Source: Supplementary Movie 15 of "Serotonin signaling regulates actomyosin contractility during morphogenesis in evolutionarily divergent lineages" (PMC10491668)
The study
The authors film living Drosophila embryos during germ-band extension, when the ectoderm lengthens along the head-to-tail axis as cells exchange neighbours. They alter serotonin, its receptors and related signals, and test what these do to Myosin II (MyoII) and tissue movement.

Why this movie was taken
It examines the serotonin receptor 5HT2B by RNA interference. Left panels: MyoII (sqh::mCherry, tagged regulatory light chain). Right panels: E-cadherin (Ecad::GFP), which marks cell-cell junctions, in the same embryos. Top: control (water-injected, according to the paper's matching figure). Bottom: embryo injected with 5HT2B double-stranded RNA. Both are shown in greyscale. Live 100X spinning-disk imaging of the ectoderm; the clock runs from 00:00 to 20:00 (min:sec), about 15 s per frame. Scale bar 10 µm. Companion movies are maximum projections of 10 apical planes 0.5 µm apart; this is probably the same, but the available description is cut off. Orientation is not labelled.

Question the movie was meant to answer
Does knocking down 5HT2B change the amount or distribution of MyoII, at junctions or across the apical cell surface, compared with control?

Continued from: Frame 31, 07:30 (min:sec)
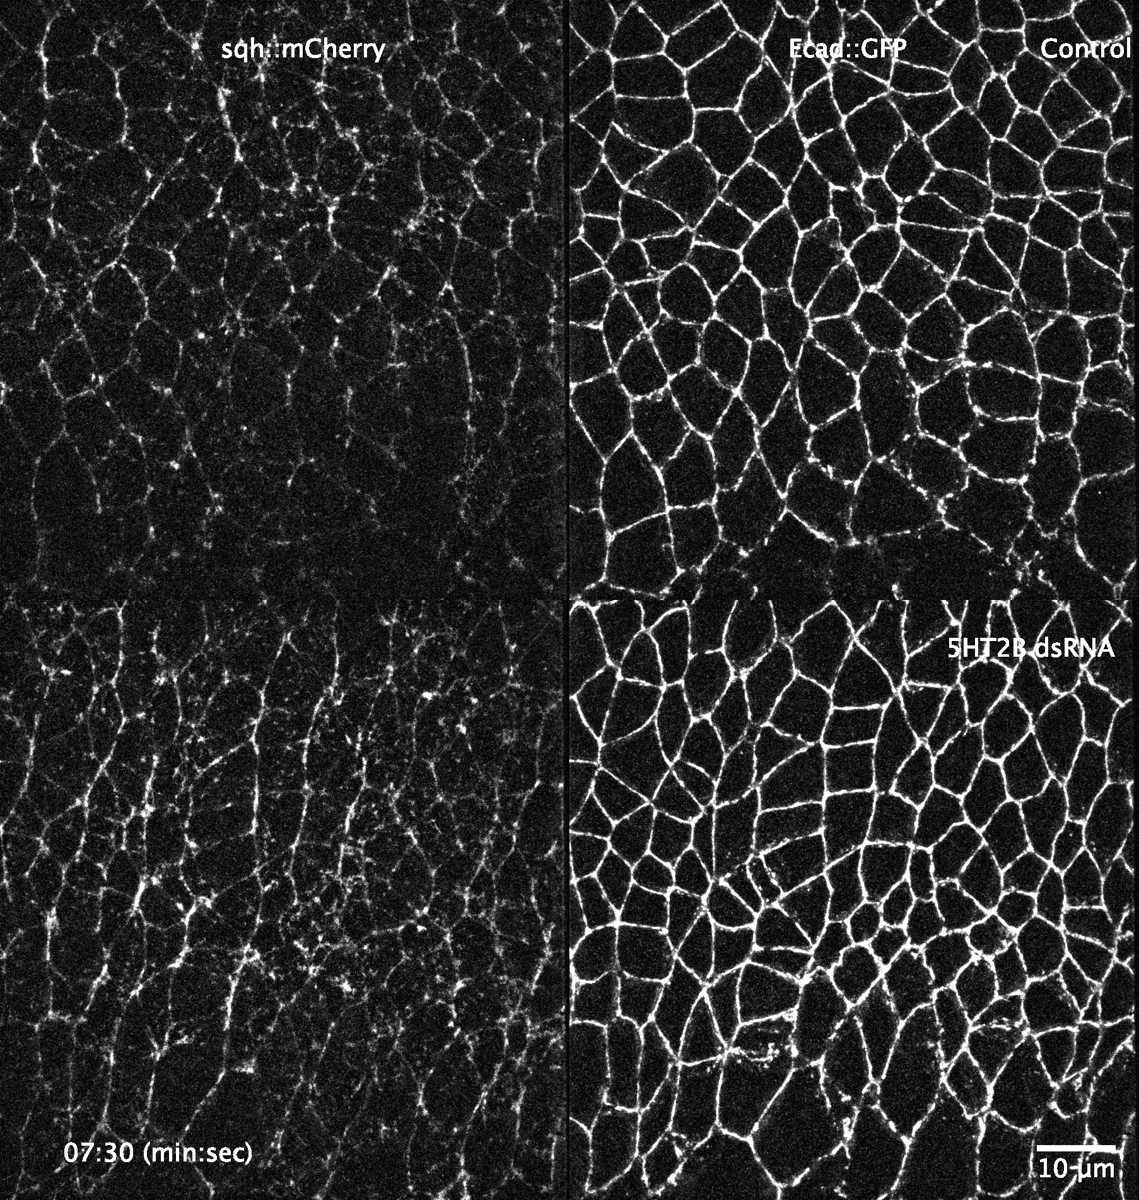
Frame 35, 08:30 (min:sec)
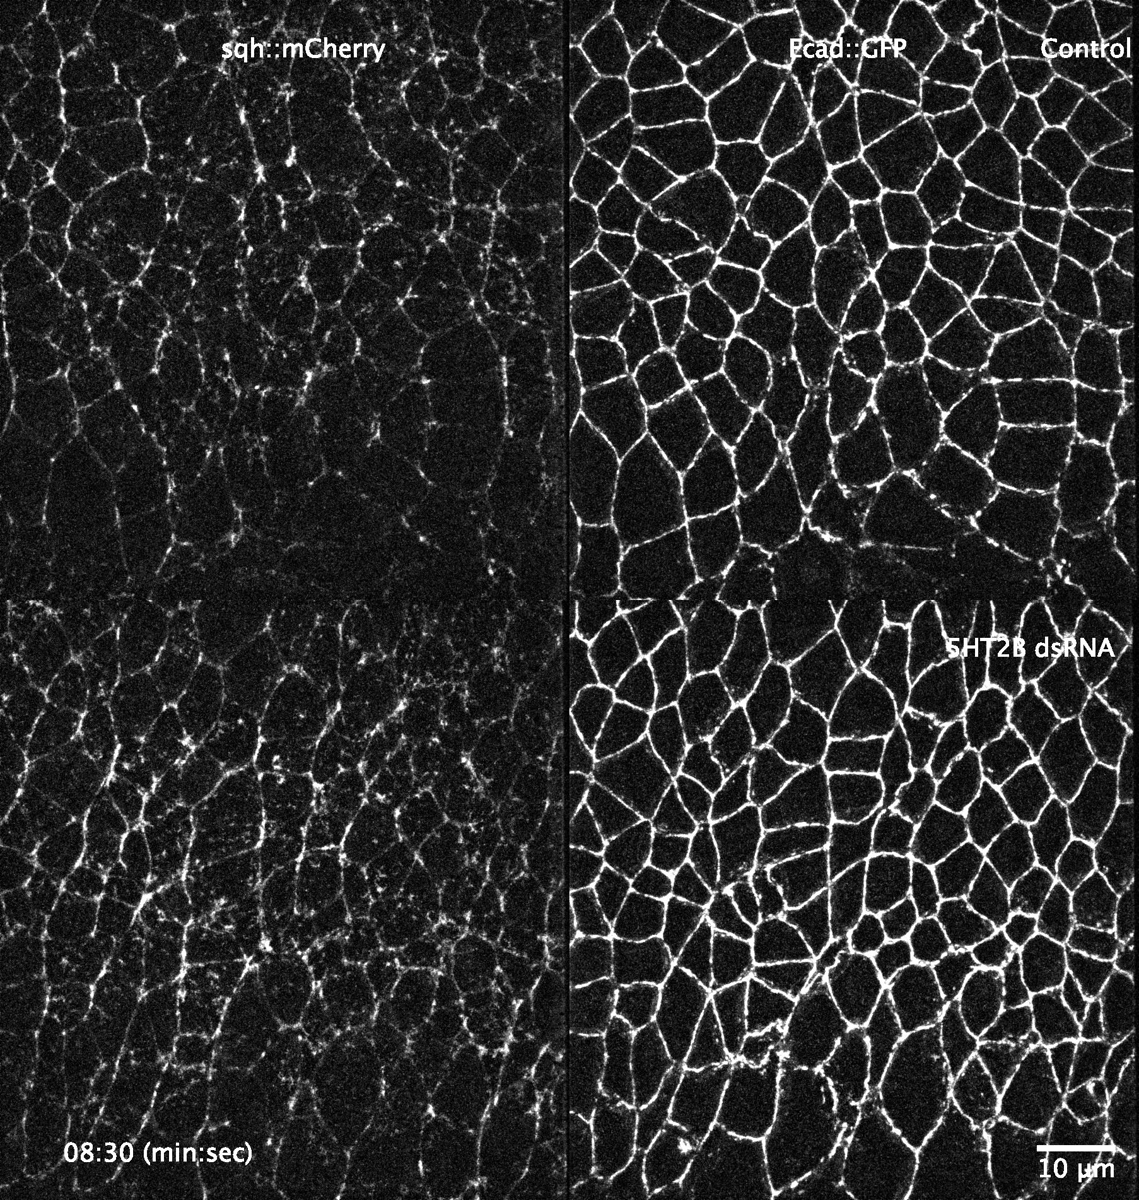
The control ectoderm is extending medial-apical contractility toward the presumed ventral midline. From about 08:15 new MyoII clusters gather over a few cells bordering the stretched population, where the medial pool had been sparse. Two neighbouring cells there narrow along the head-to-tail axis as their E-cadherin borders turn kinked and beaded, and a small rounded apex forms beside them. A pulse pulling membrane in faster than it can be smoothed or removed would probably look like this. A midline-side cell also shrinks to a punctate patch without such clear MyoII, so compression or tilting out of the imaged planes may suffice there.

In the 5HT2B-depleted embryo, the clusters over the compact mid-field cells disperse as others appear farther from the midline, while the junctional lines persist. Its ruffled apex collapses to a narrow strip. MyoII clusters lie mainly over the adjoining cell rather than over the strip, and the cells that met beside it lengthen their new contact, so squeezing by neighbours remains likelier than its own constriction.

Control cells farther from the midline still approach the slower-moving stretched cells, so convergence continues. Depleted junctions retain more MyoII, but the medial difference again varies with place and pulse phase.

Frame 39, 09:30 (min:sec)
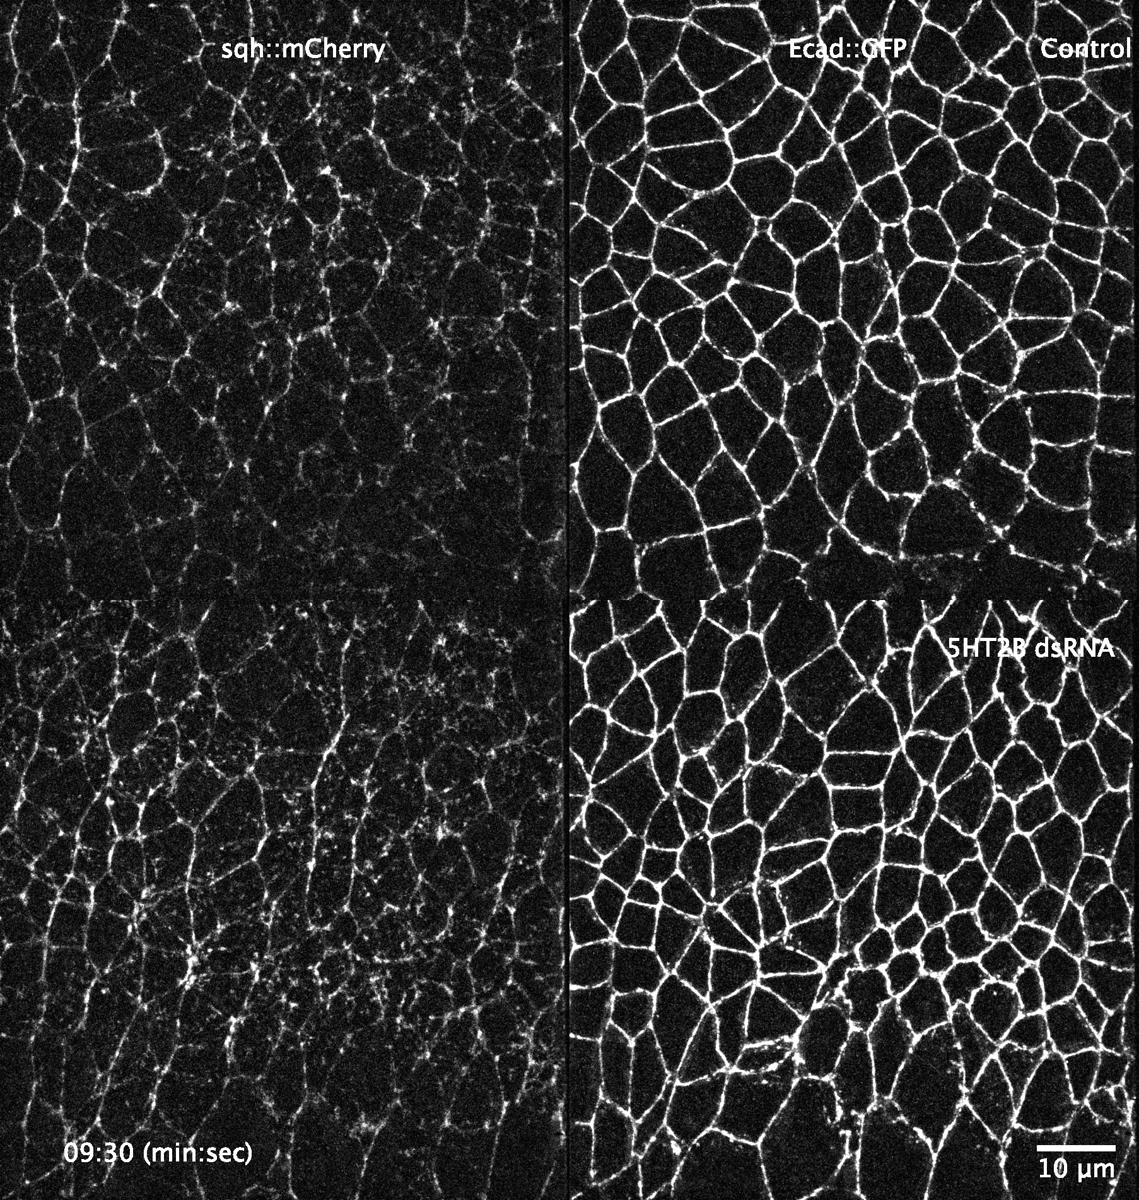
The control ectoderm is relaxing after the medial-apical pulse that had reached the cells bordering the stretched population. MyoII clusters there disperse over the minute, and one of the cells beside them that was pinched narrow widens into a broad apex, while its beaded E-cadherin borders straighten. The punctate patch nearer the midline also reopens into an outlined cell, so both contractions were reversible rather than the start of ingression. Control MyoII now lies mainly as thin junctional outlines, with medial clusters mostly farther from the midline.

In the 5HT2B-depleted embryo, clusters return from about 09:00 over the compact, rounded mid-field cells, where they had dispersed by 08:30. This recurrence suggests that depletion has not abolished medial pulsing. Some long MyoII lines weaken while another becomes more distinct, so the junctional pool is also being redistributed. The squeezed, ruffled apex remains narrow.

Depleted MyoII is again clearly richer, especially medially, but the control is between pulses near the midline, which exaggerates the contrast.

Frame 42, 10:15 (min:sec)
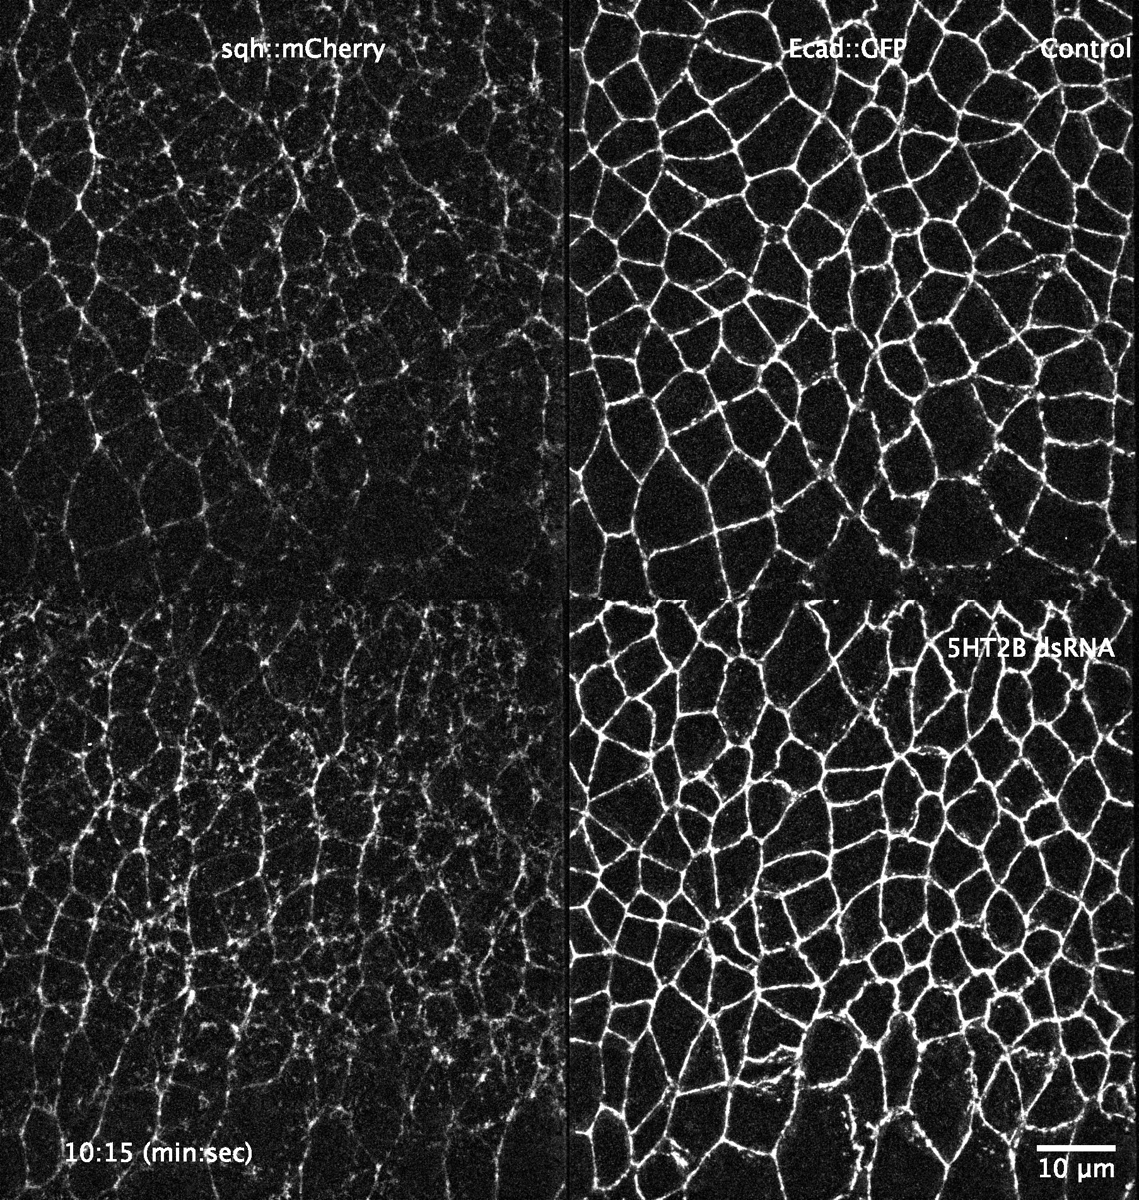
Medial-apical MyoII is shifting to different cells in both embryos, and this time the local membrane deformation follows it. In the 5HT2B-depleted embryo, clusters thin over part of the compact mid-field patch but gather where several wedge-shaped cells meet near one point. One wedge there narrows and its straight E-cadherin contacts bend by 10:15, probably as a pulse pulls them inward faster than membrane is removed. Farther from the midline, another group of clusters lies over a cell whose contact has curved and become beaded. The converging contacts look rosette-like, but I do not see them resolve into new neighbours.

Control regains clusters beside kinked, narrow cells bordering the stretched population, so the quiet state at 09:30 was a gap between pulses. The midline-side cells stay MyoII-poor.

The depleted junctional lines persist, while its ruffled apex remains narrow without a strong MyoII focus. Depletion thus leaves pulsing and planar polarity in place; MyoII is still more abundant than in control, though stage remains a possible cause.

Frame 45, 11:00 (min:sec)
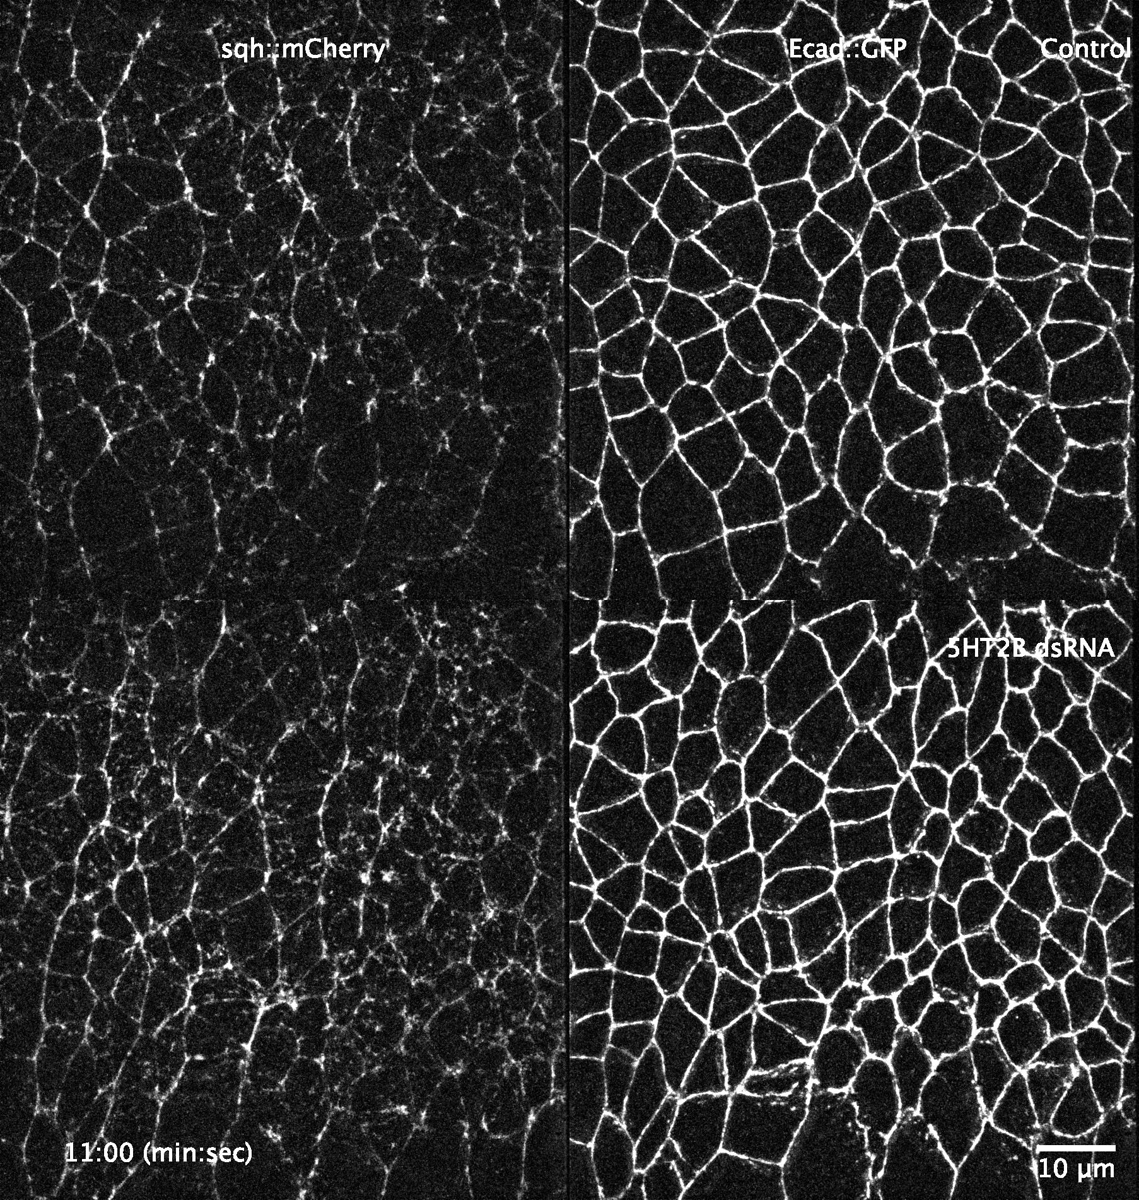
Medial-apical contraction is moving from one group of cells to another in the 5HT2B-depleted embryo, and the deformation it causes looks reversible. Where the wedge-shaped cells meet, coarse MyoII clusters thin to a star-shaped focus at the shared vertex, and the bent contacts straighten as the pinched wedge widens again. The rosette-like meeting point persists, so no exchange has resolved there. Nearer the stretched population, MyoII gathers by 11:00 over a small cell that shrinks to a crumpled, beaded apex from about 10:45, the clearest match yet between a cluster and local constriction. Farther out, new clusters lie beside small, narrow cells with a beaded contact.

The long-squeezed apex stays ruffled without comparable MyoII, which still favours compression.

In control, clusters bordering the stretched cells fade, and a kinked, narrow cell there becomes smoother. Thin junctional MyoII traces some borders of the large midline-side cells. Depleted MyoII remains richer, but both embryos pulse and relax, so the difference looks more like amount than mechanism.

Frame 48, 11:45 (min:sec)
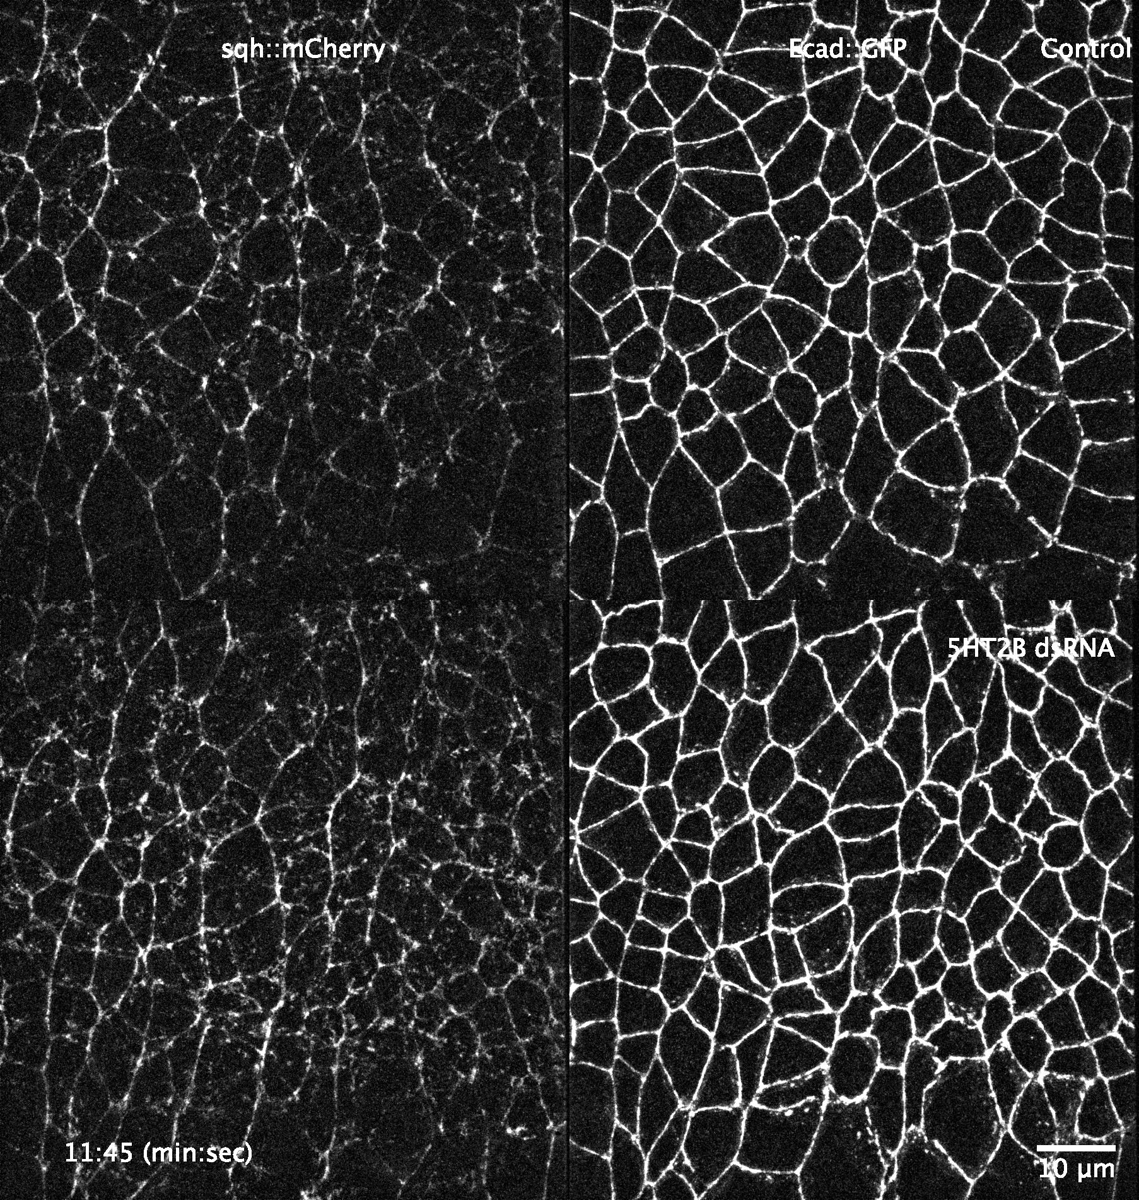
The control ectoderm is strengthening its junctional MyoII, while the 5HT2B-depleted one redistributes MyoII between sites with little change in amount. In the depleted embryo, clusters near the stretched population and in the mid-field thin in places by 11:45, and long, parallel lines stand out along the contacts that neighbour exchange would shorten. Clusters gather elsewhere in the mid-field, next to a contact that has bent into a hook, probably a fresh pulse pulling membrane inward.

At the midline-side end of the wedge cells, one pair of head-to-tail neighbours has parted and a short new contact appears at 11:45 between cells on its outer and midline sides. That multicellular vertex is therefore starting to resolve one pair at a time. The ruffled apex beside it also reopens, from a strip into a wedge of about 30 µm² with a punctate lower border, which argues against ingression.

Control junctional MyoII links into longer, more continuous lines, with clusters beside a rounded cell and its buckled contact. A ragged E-cadherin border near the midline smooths further, and a new contact grows at a completed exchange. Depleted MyoII is still richer, but the control's growing lines narrow the junctional contrast, so stage remains a plausible contributor.

